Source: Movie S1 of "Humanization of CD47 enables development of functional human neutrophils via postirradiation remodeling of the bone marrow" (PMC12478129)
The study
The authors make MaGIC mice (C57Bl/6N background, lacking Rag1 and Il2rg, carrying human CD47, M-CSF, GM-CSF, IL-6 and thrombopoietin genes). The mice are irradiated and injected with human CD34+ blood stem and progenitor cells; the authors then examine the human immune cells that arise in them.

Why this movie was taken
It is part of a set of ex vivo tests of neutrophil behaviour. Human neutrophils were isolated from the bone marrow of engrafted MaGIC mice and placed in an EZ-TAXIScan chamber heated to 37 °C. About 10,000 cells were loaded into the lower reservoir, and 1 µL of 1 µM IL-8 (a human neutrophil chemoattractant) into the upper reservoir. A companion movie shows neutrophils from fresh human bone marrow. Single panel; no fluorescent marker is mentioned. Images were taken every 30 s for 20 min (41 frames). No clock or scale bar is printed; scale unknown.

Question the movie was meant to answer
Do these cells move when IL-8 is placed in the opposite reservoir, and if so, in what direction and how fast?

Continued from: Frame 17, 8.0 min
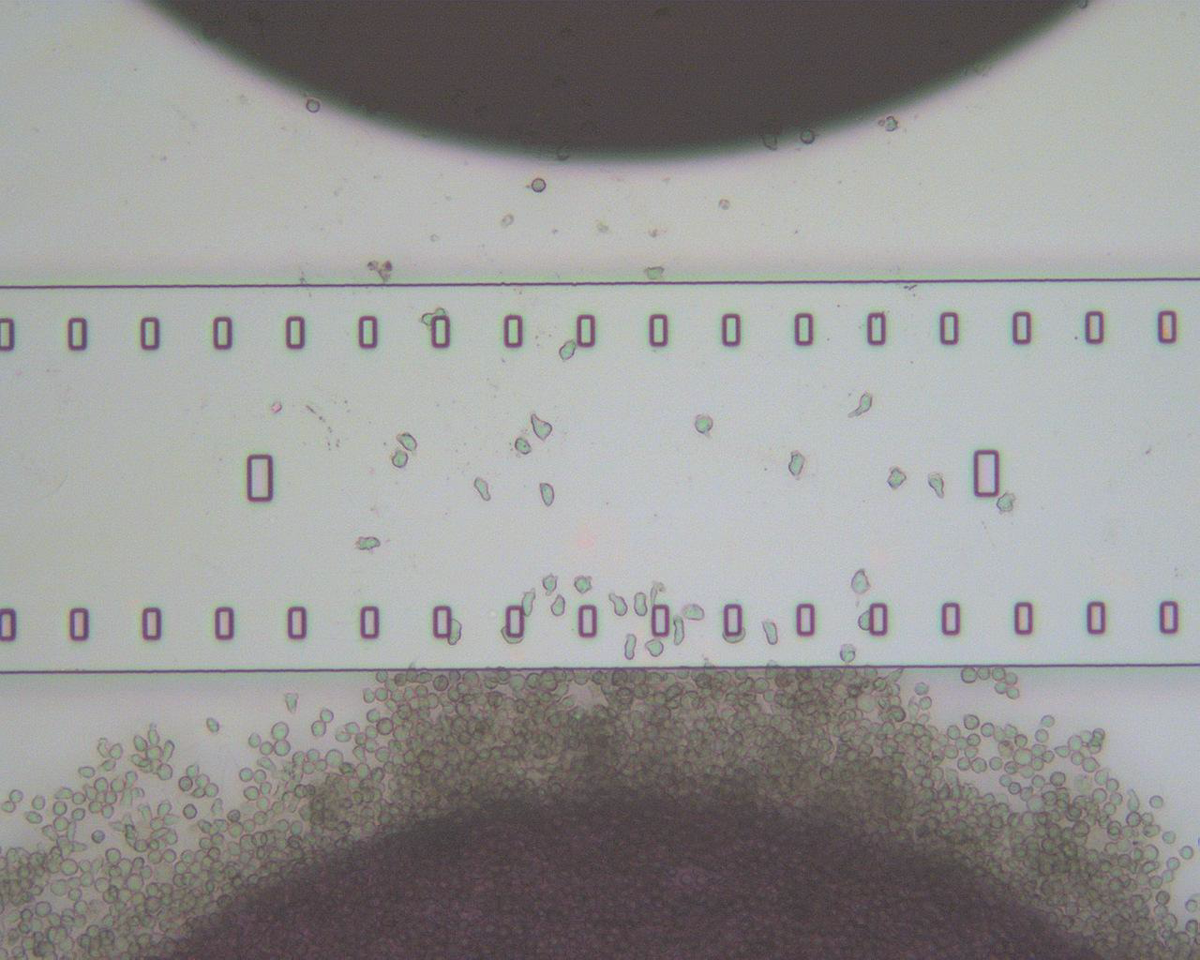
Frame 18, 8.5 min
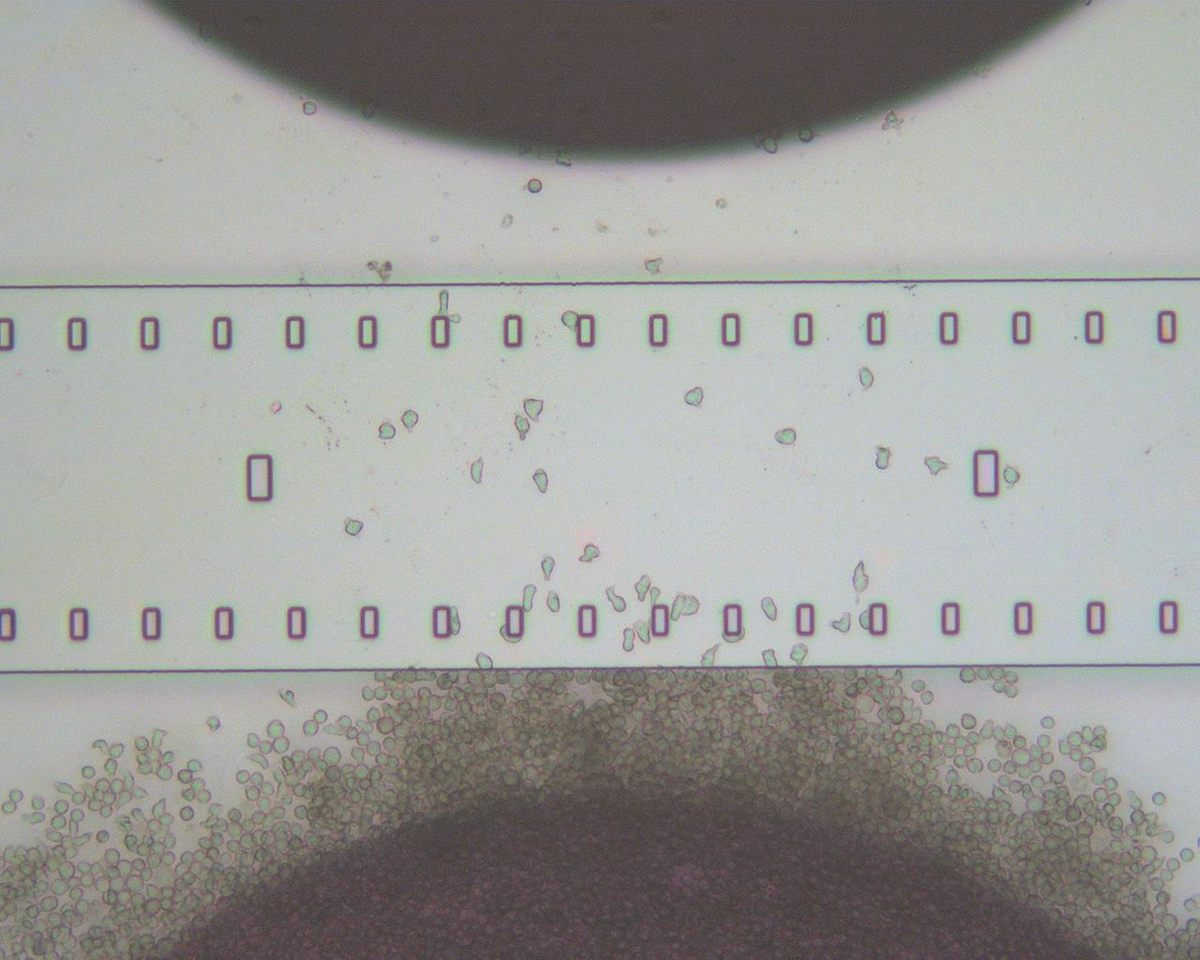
Recruitment picks up again: about four neutrophils newly enter at separate points along the pile's edge, some already elongated. This weakens any idea that entry was fading, although nearly all of the pile remains round.

The jam at the first pillar row continues to ease. The two cells that broke free gain about one and nearly two more cell diameters, and another clears the row. Two others move up by about a diameter, one coming to rest against a slower neighbour, so contact between cells may add to the delay. Several pillar-hugging cells still hardly move. The probing process is shorter again, which fits a front being withdrawn.

The group ahead keeps its heading toward IL-8 at roughly 1 to 1.5 diameters per 30 s. The second cell, flattened at its pillar before, now stretches toward the far edge, probably by extending a new front while its rear stays held. The third draws level with its far-row pillar. The leader gains only about half a diameter, so it is slow rather than fully arrested.

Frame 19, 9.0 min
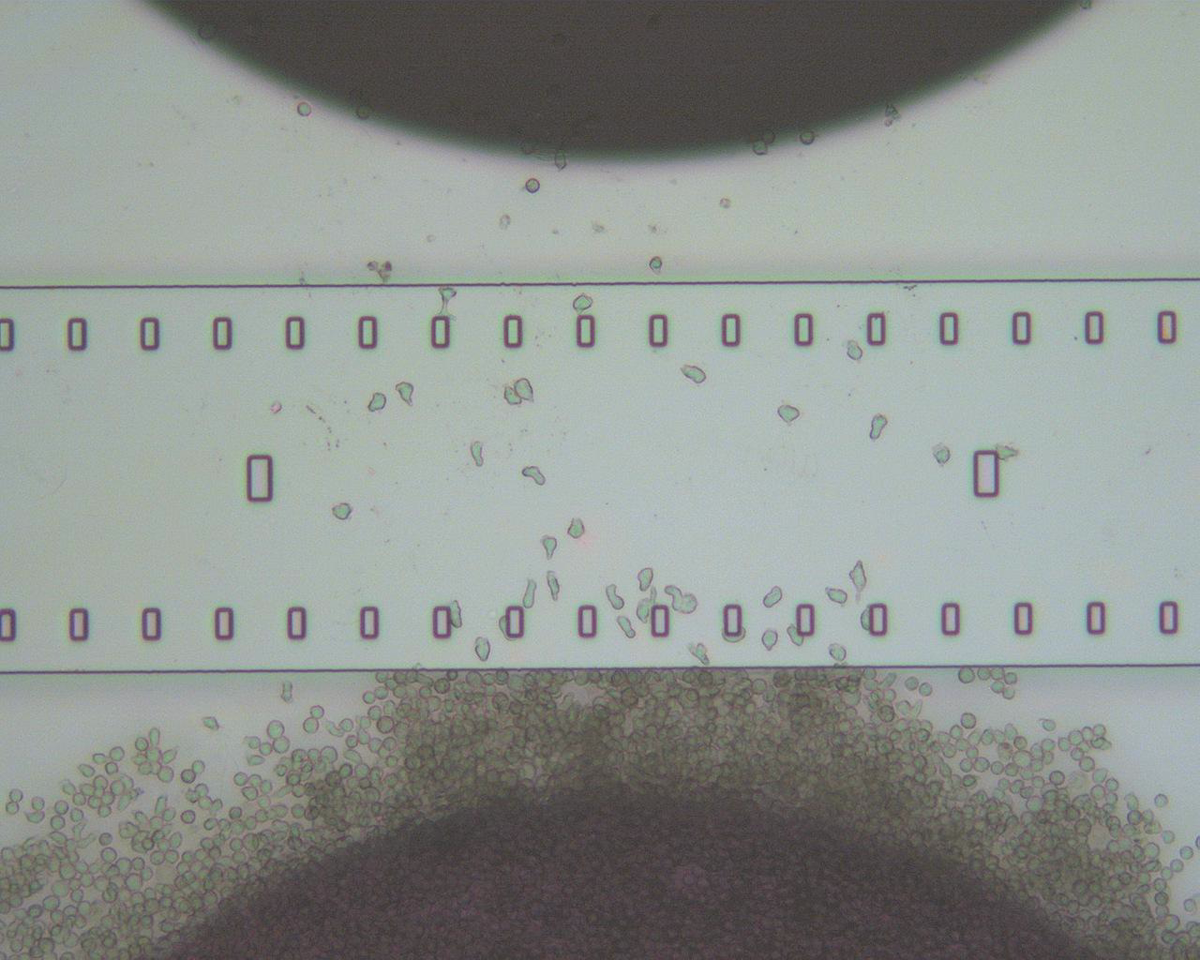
The front neutrophils are completing the crossing towards IL-8. The second cell draws its stretched body up to the far edge, now with a broad front and narrow rear, as expected if its held rear has released. The third slips past its far-row pillar, and a fourth reaches that row. The leader, beyond the edge, hardly moves and has become round, so it has probably lost its polarity. Receptor desensitisation, a flatter gradient or loss of confinement would all fit.

Most of the group behind gains about 1 to 2 cell diameters. One cell instead bends sideways and barely advances, probably turning.

At the first pillar row, one neutrophil breaks clear by about 1.5 diameters, and another works from beneath a pillar to its side. Others stay pinned, yet one already clear of the pillars, with a long thin tail, also barely moves, perhaps because its rear remains attached. The recent entrants mostly advance about a diameter, and another enters, so recruitment continues.

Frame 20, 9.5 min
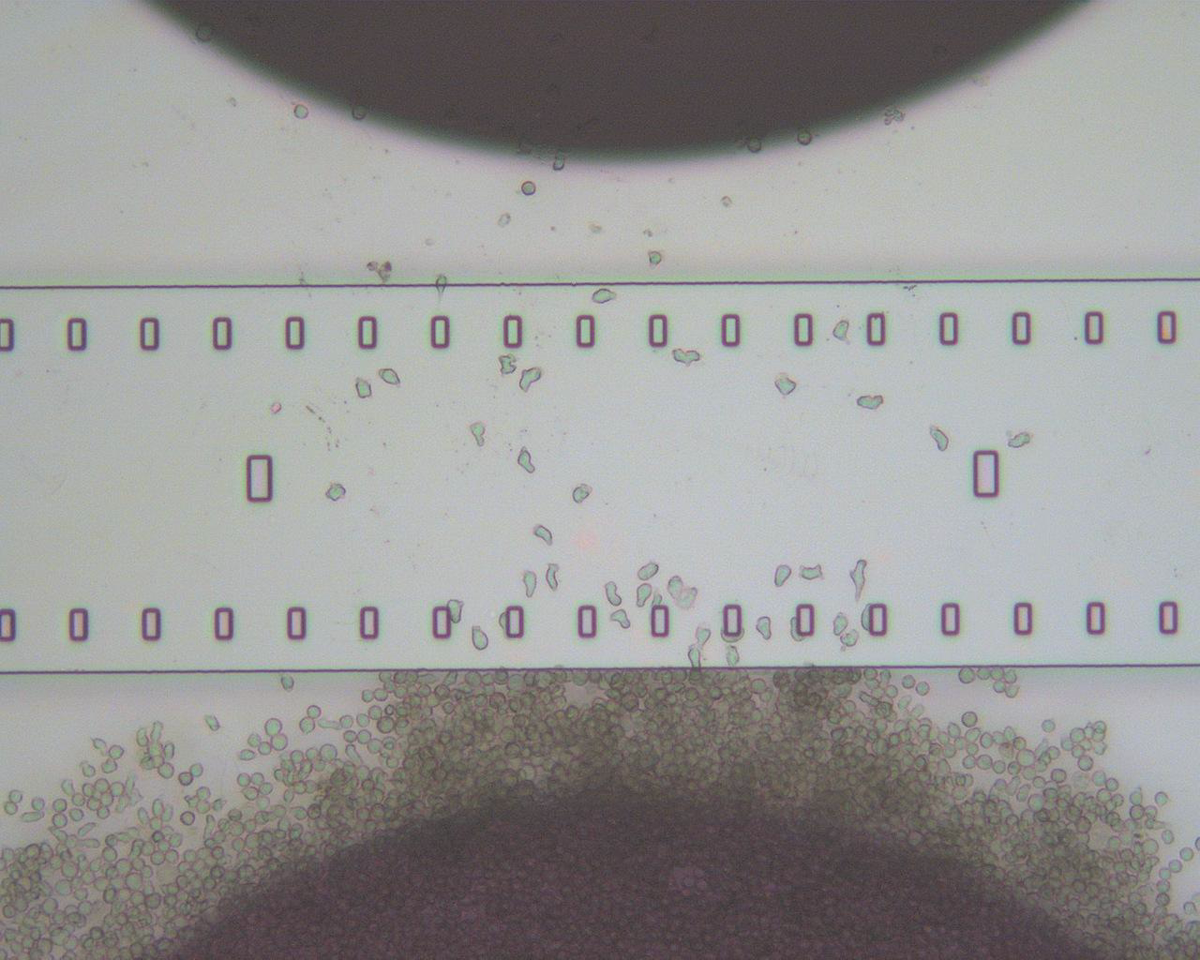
The crossing to the IL-8 side continues. The second neutrophil now straddles the far edge, and a fourth threads between far-row pillars, while the third stretches and slides sideways along the edge. The rounded leader barely moves, so its loss of polarity persists.

Most of the group behind keeps its heading, gaining about 1 to 2 cell diameters. The cell that had bent sideways now points up the terrace and gains about one, supporting a turn. Several others broaden across their path, two with a notched front. These are probably competing actin-driven lobes, of which the one nearer IL-8 usually wins.

At the first row, two neutrophils clear of the pillars gain more than a diameter, one then stretching sideways with two broad ends. Others stay pinned. The long-tailed cell lengthens but hardly shifts, which fits a front pulling against a held rear. About three more neutrophils enter, so recruitment holds, though the pile stays mostly round.

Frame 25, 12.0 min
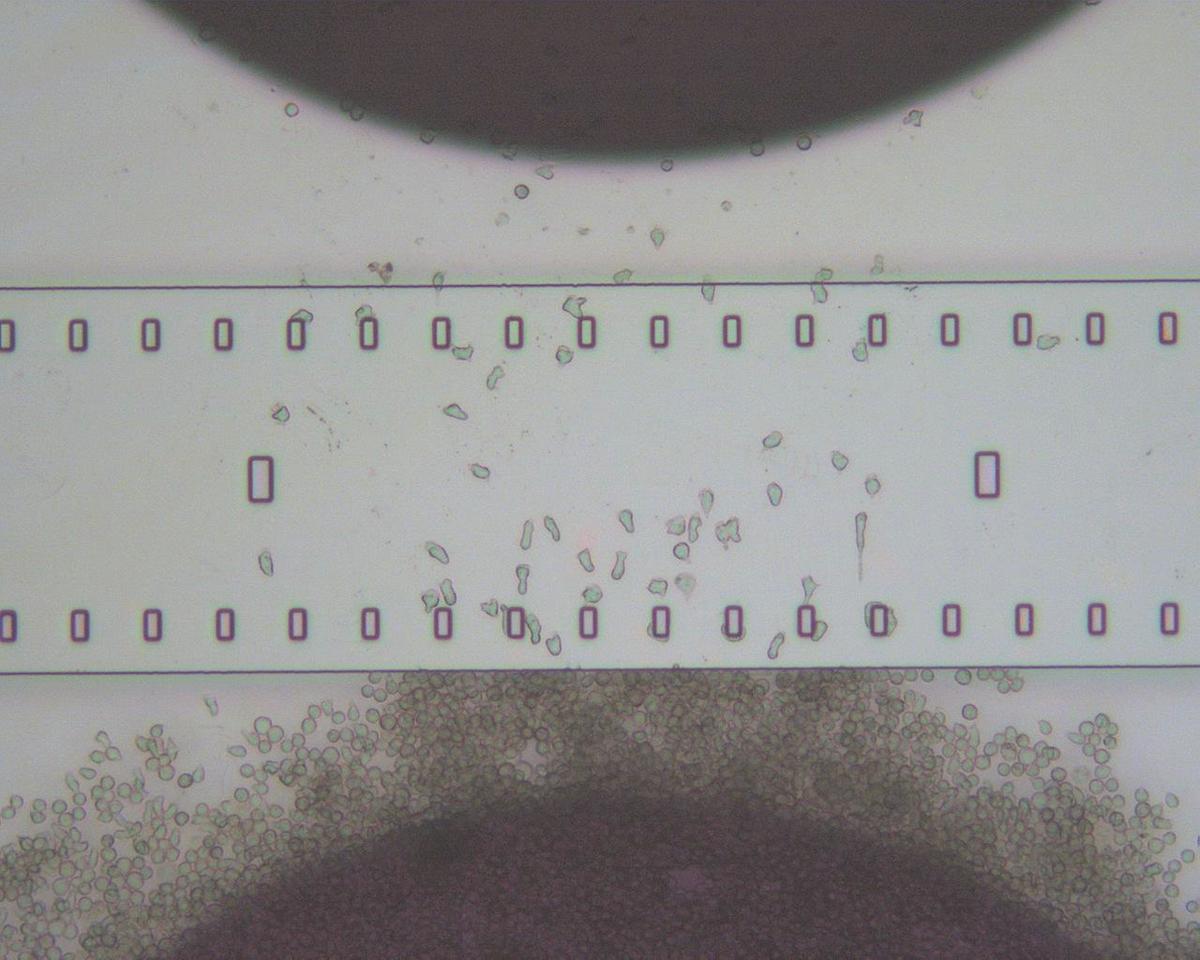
The delayed second wave is now migrating toward IL-8 on its own, so the jam at the first pillar row mostly postponed the response. About twenty neutrophils form a loose advancing band beyond that row. The fastest hold about three cell diameters per minute, the central cluster roughly half that. A lone cell that entered at the pile's flank passes the row at full pace, which supports crowding as part of the central delay. Several pillar-hugging cells remain pinned, and one pale, flattened cell just above the row creeps only about one diameter, perhaps because it is strongly spread or weakly polarised. Entry continues, with most of the pile still round.

The long-tailed neutrophil advances its front about three diameters while its tail end comes up by only about one, stretching thin. Its front clearly works, so rear release, probably of adhesions, is the likely limit.

Most of the first wave now reaches or passes the far row. The leader creeps about one diameter closer to the IL-8 reservoir and elongates again, so its rounding was not a lasting loss of polarity; desensitisation alone explains it less well.

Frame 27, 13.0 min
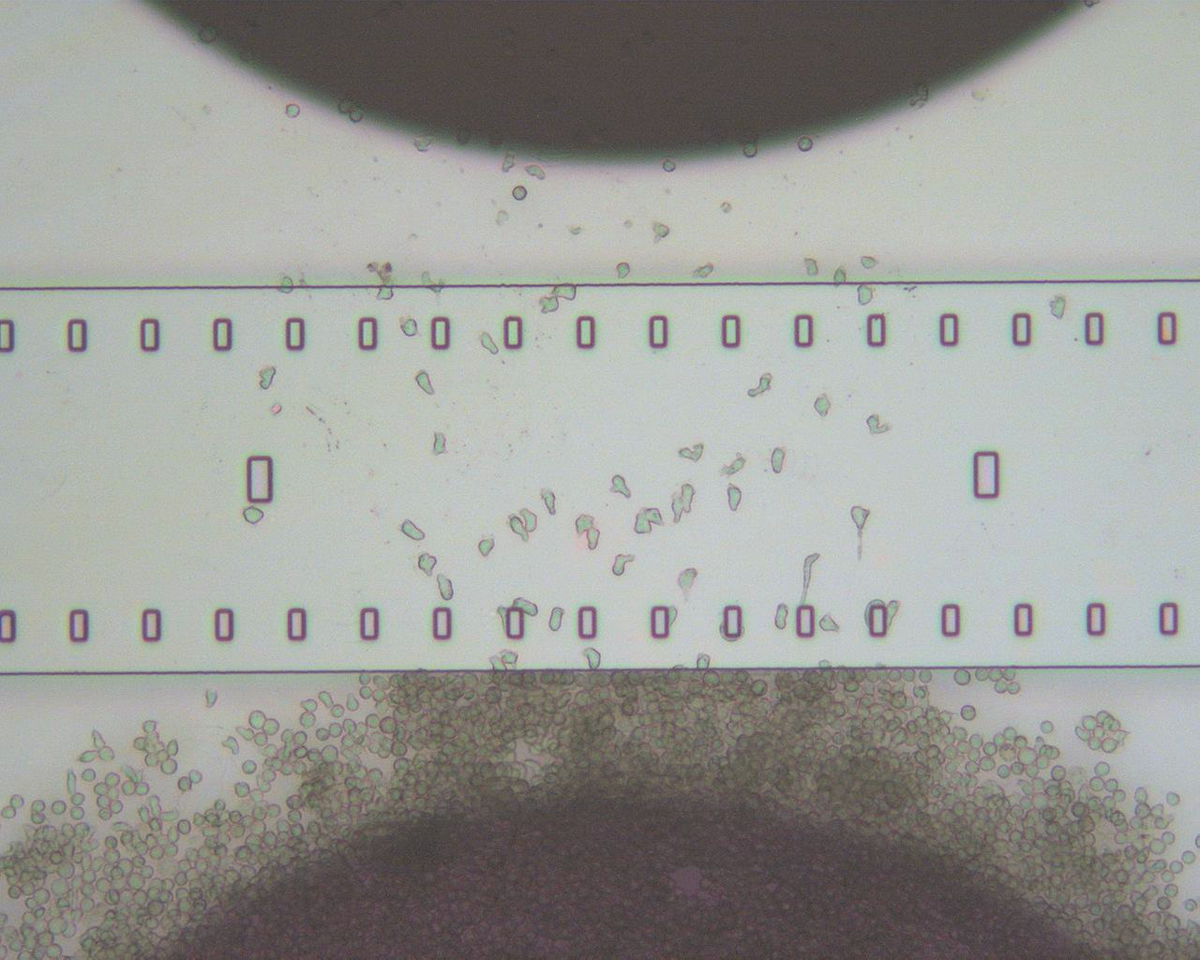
The neutrophils keep streaming toward IL-8 and arriving, but they slow once across. About three more clear the far edge, and others straddle it or slip past far-row pillars; cells on the open terrace beyond the dense central band still climb roughly three diameters per minute. Those already over the edge, including the leader, shift by less than about one diameter. The slowing therefore goes with the place rather than one unusual cell, as expected from a flatter gradient, lost confinement or exposure to high IL-8.

Within the central band, touching cells form and break pairs, and two that overlapped separate and advance at different rates, so these contacts are not lasting adhesion. One cell makes almost no net progress.

The long-tailed neutrophil's tail end comes up by about a diameter while its body broadens and hardly advances, consistent with its rear starting to release. Another cell stretches thin from a first-row pillar, probably with its rear held. About four more enter at the pile's edge.

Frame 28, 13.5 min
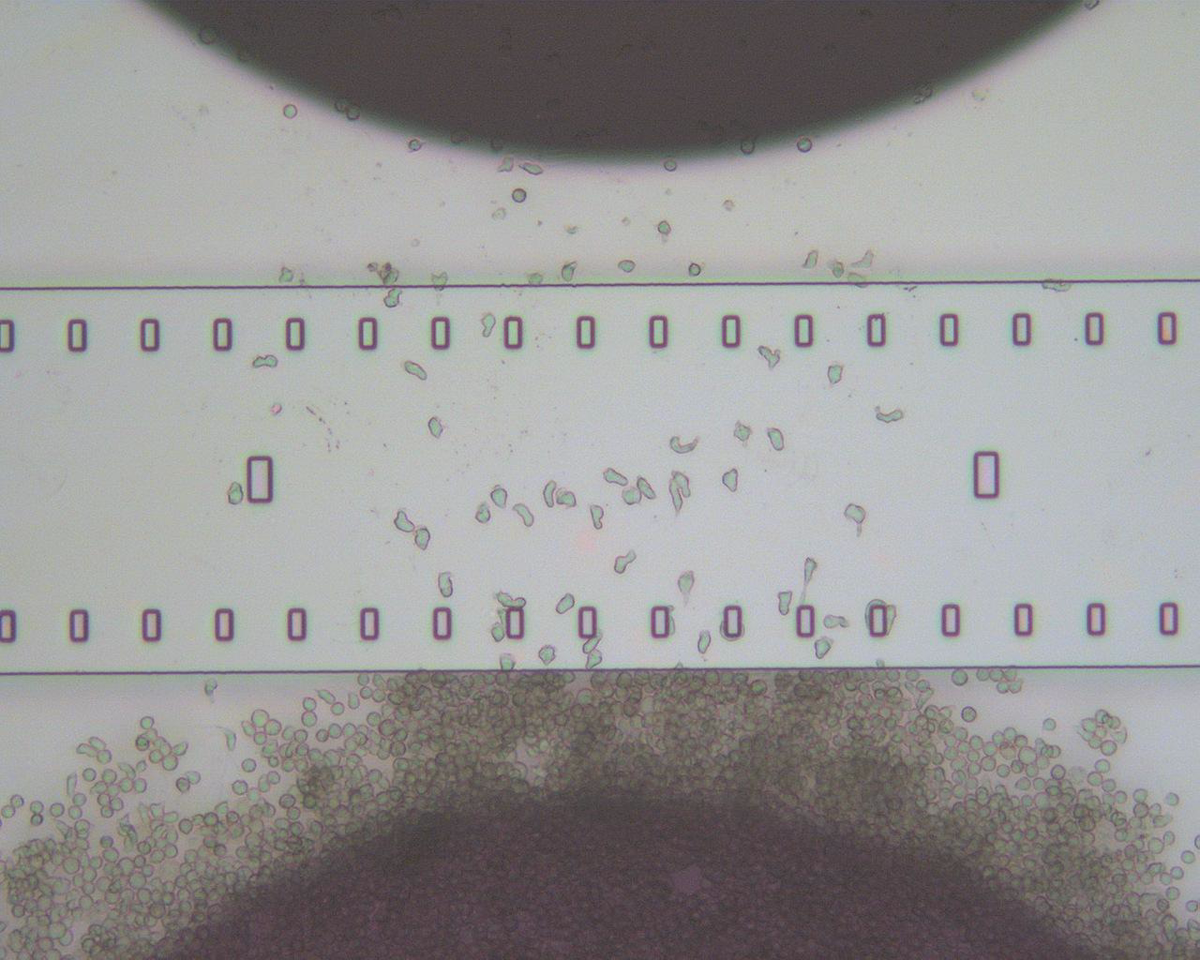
The long-tailed neutrophil has now freed its rear. Its tail is almost completely drawn in and its body compact, though it advances less than half a cell diameter, which strengthens the reading that rear release limited it. The neutrophil stretched from a first-row pillar is not yet free: its body thickens and its tip gains nothing.

The central band still climbs toward IL-8 at about half to two diameters per 30 s, and several touching pairs separate, again arguing against lasting adhesion. One cell slides around a mid-terrace pillar, and another nearing the far row shows a forked front, probably competing lobes. The straggler noted before still makes almost no progress.

About three more neutrophils clear the far edge. Beyond it, two previously irregular cells become round, so rounding there is not unique to the leader. It fits weaker directional input or lost confinement, but cannot tell these from high IL-8. About two or three new cells enter, sustaining recruitment.

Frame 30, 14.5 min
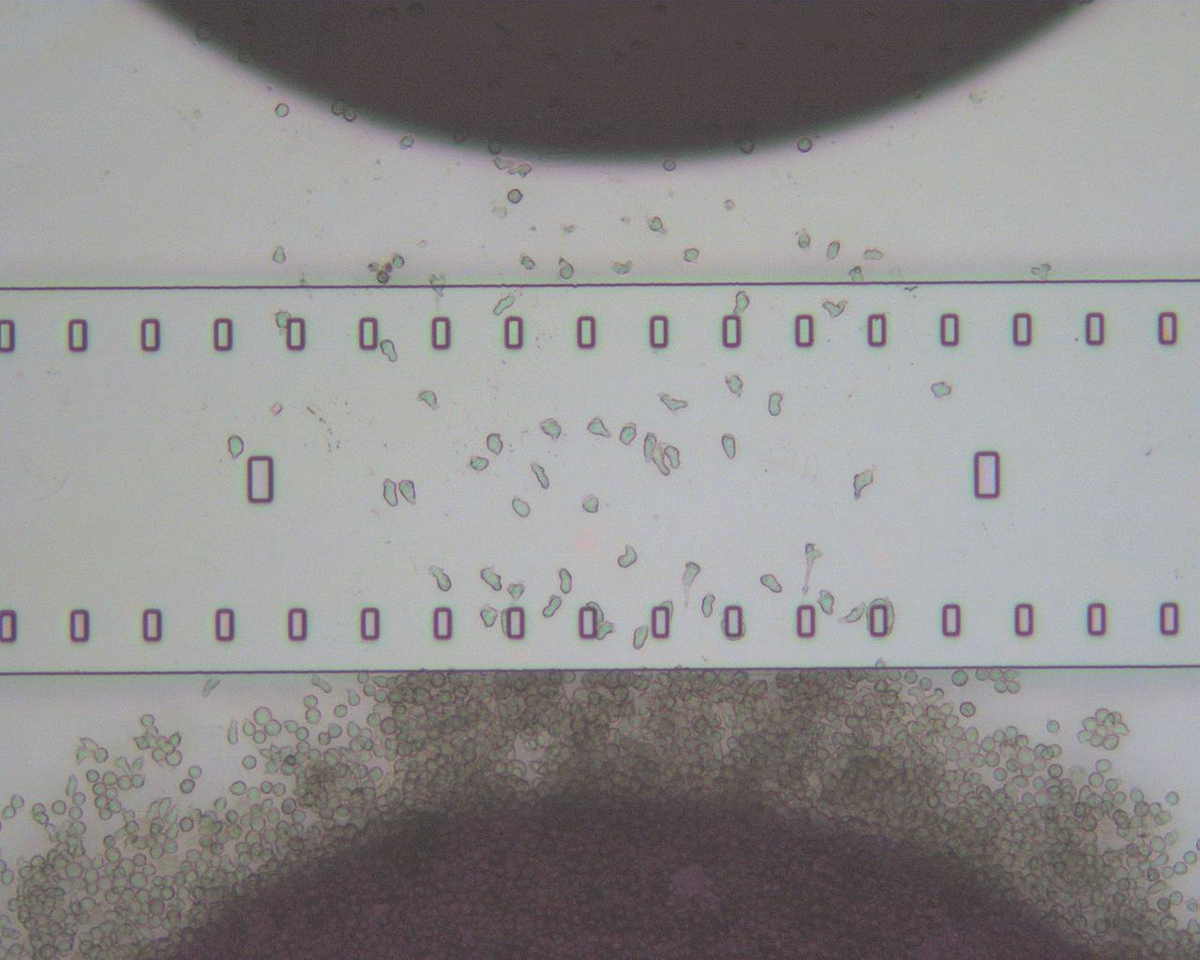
The central band has picked up speed toward IL-8, while the first pillar row empties behind it. Most band neutrophils gain about two to three and a half cell diameters in a minute, so the earlier delay and slow pace did not reflect a lasting motility defect. Two cells pass far-row pillars, one stretching sideways near the edge. The straggler only reshapes, so shape change alone does not ensure traction.

Several cells held at or below the first row now move up beside or past its pillars, but only about one clearly enters. Recruitment may be fading, though it has dipped and recovered before.

The neutrophil that freed its rear now climbs again, gaining nearly two diameters with only a short stub behind it, which supports rear release as what had limited it. The one stretched from a first-row pillar advances its tip by about a diameter while remaining thin. The pale, flattened cell just above that row also draws out: its body edges forward while its tail lengthens, consistent with a held rear.

Beyond the edge, recent arrivals often creep about a diameter closer to the reservoir, so crossing slows migration without abolishing it.

